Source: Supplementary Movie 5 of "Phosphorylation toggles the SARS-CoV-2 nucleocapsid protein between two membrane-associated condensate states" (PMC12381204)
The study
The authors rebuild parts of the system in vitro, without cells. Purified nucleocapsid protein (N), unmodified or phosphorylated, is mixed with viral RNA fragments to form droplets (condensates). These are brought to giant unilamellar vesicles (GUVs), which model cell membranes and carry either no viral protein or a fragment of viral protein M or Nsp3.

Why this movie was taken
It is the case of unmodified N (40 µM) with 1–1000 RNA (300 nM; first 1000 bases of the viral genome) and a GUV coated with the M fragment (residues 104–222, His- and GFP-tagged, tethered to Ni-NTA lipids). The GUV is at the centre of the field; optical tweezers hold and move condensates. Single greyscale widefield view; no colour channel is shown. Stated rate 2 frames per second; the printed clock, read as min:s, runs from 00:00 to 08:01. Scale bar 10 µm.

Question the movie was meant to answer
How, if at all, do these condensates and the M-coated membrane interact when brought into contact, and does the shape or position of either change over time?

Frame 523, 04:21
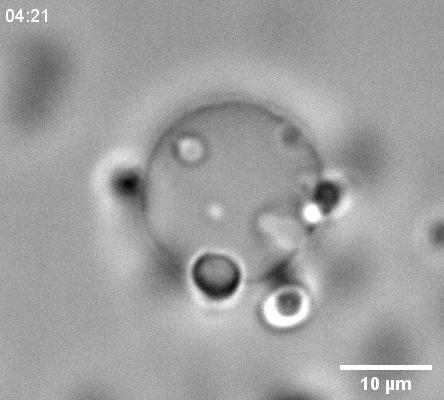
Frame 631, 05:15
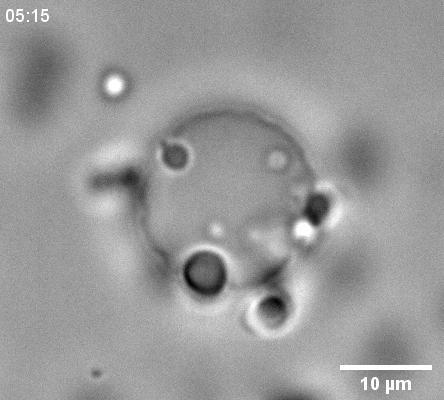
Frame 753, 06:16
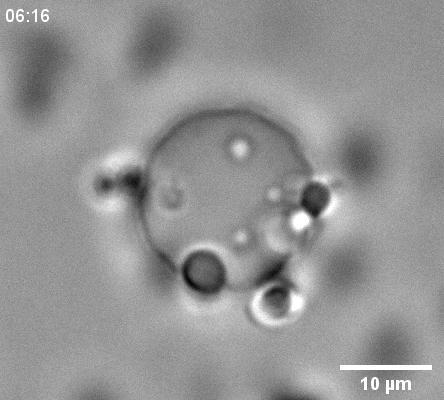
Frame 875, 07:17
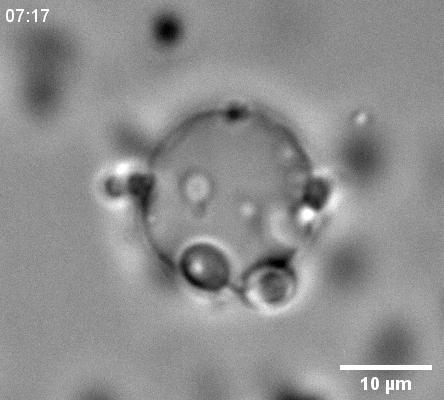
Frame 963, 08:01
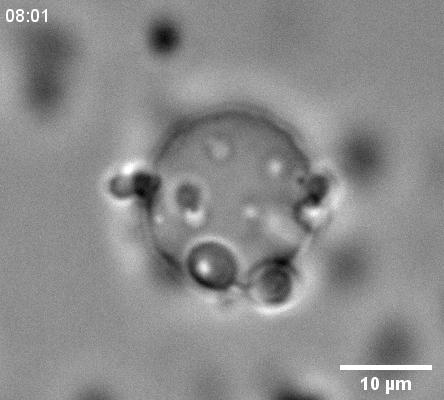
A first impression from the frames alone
Two membrane-bound condensates approach each other in stages and end up joined by a short strand. Seen: their centres are about 11 µm apart at 03:54, about 8.5 µm at 04:21-06:16, about 7.6 µm at 07:17 and about 7 µm at 08:01 (measured on the contact sheets). The rim between them shortens to a thin strand, visible from about 06:52. The note on the final frame does not connect these steps into one trend. Established: particles that bend the same membrane can attract each other through it. Inference: the approach may be membrane-mediated attraction. Alternatives are a shared stretch of membrane being used up by wrapping, a strand of N-RNA that contracts, general shrinkage of the vesicle, or the trap. The vesicle outline shrinks by much less in proportion over this period, so shrinkage alone seems insufficient.

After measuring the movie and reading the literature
A two-droplet chain folds against the vesicle
On one artificial vesicle, two protein-RNA droplets seem to draw together, but about three quarters of the net change comes from the far droplet of a two-droplet chain swinging towards the vesicle, while the chain's base ends almost as far from the other droplet as it began; the cause is untested.

First, what could not be tested: the cause. There is one chain on one vesicle, one projected view, no trap log, and no lipid or N stain of the strand. The authors state that low-power tweezers held condensates in the imaging plane during the timelapse, so attraction between free particles cannot be deduced.

The reader saw two condensates on an M-coated vesicle draw together and end joined by a strand. The pixels confirm a net approach but change its meaning. The 'end body' begins as the outer droplet (D) of a two-droplet chain. A dark droplet (P) sat on the rim first, and bright droplets joined its outer side from about 02:31. The engulfed droplet (A) and D go from 10.2 to 8.1 µm, back to 8.8, then to 7.5 µm, a 27% net fall. A to P, the attachment site, goes 8.3, 6.9, 7.6, 7.8 µm, a 6% net fall. The P-to-D direction turns from 71 to 105 degrees. Over the whole period, moving D about a fixed P accounts for about three quarters of the A-D fall.

Other distances fall too, in 8 of 8 pair checks; for example A to the left body falls 17.5% and P to the right body 21%. Scaled by the left-right distance, A-P opens 8%. The reader's own refuting condition is thus partly met.

Several measurements go against a pure swing. In the first minute A-P closed by 1.4 µm, and that motion outweighed the swing; A also moved about 1 µm away from the left body, and only half to two-thirds of the A-P closure was later undone. A-D fell more than any other pair, and still 14.5% after scaling. D's fitted size changes with its appearance, and late P may include folded rim.

The strand is about as dark as ordinary rim but somewhat narrower (0.8 against 1.0-1.2 µm), in line with the earlier rim. That it is the last uncovered rim is an inference. Its late sharpening coincides with a focus step.

The best explanation, at about 60%, is a hinged chain settling onto a shrinking vesicle. Adhesion, coalescence, traps and gravity are possible drivers, none separated here.

Fig. 2e shows this vesicle, and the paper reports binding and partial engulfment; the passages read do not mention pair distance, swing or strand. None of the five other movies shows it in the frames sampled, and none repeats this composition. The nearest outside result is attraction between wrapped colloids, absent for unwrapped ones. The motion is real but ordinary; the attraction reading is not supported.

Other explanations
Percentages are judgements; contributors may overlap.
Trap forces: about 50% as a contributor, 15% as sole cause. For: low-power traps were on. Untested: no trap log. The reversal after stage 1 fits external forcing or passive rearrangement.
General shrinkage: about 80% as a contributor, 5% as sole cause. For: 8 of 8 other pair checks fall. Against: A-D still falls 14.5% after scaling by L-R.
Pure tilt or focus effect: about 10%. For: D starts defocused and later sharpens; D's fitted size changes. Against: the sideways turn of P-D begins long before the late focus step.
Membrane-mediated attraction as main cause: about 5%. For: A-P closed 1.4 µm in stage 1. Against: later partial reversal, A-P +8% after scaling, and D hanging from P rather than visibly wrapped early.
Contracting N-RNA strand: about 3%. Against: strand resembles rim in darkness and lies in line with it. For: it is somewhat narrower than the earlier rim, and no N or RNA channel was available.
Membrane used up by wrapping: about 20% as a contributor. For: A becomes lens-like and D covers more rim. Membrane area was not measured.

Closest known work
PMC12381204 (opened in passages; source, nearest): same vesicle, binding and wrapping reported; no pair distance or chain swing found in what was read.
PMC5020653 (opened in passages): colloids on GUVs; only wrapped particles attract, reversibly, over about 2.5 particle diameters at about -3.3 kBT. Same: bodies deforming a GUV. Differs: free-particle statistics; here the base shows little net approach and traps were on.
PMC9354246 (opened in passages): coacervates wrapped by liposomes, up to 20 min in one case, possibly because several interact at once. Same: slow multi-droplet wrapping. Differs: pair approach not seen in the passages read.
PMC9965763 (opened in passages): theory and review of droplet adhesion, engulfment and capillary bridges.
PMC11363220, PMC9933614 (search results only).
Left as new: only the description of one chain swinging on one vesicle; no new mechanism.

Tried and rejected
Template tracking drifted and was replaced by circle fits checked by overlay in 12 frames. Vesicle radius from the upper arc varied with focus (8.2-10.5 µm), so L-R was used as size reference; L-R is itself a pair of moving bodies, so the scaling is approximate. A first ellipse fit gave no output. A polar kymograph was too jittery to quantify and is not used as evidence. Of four literature searches, no title or opening described this swing; weak evidence of absence.

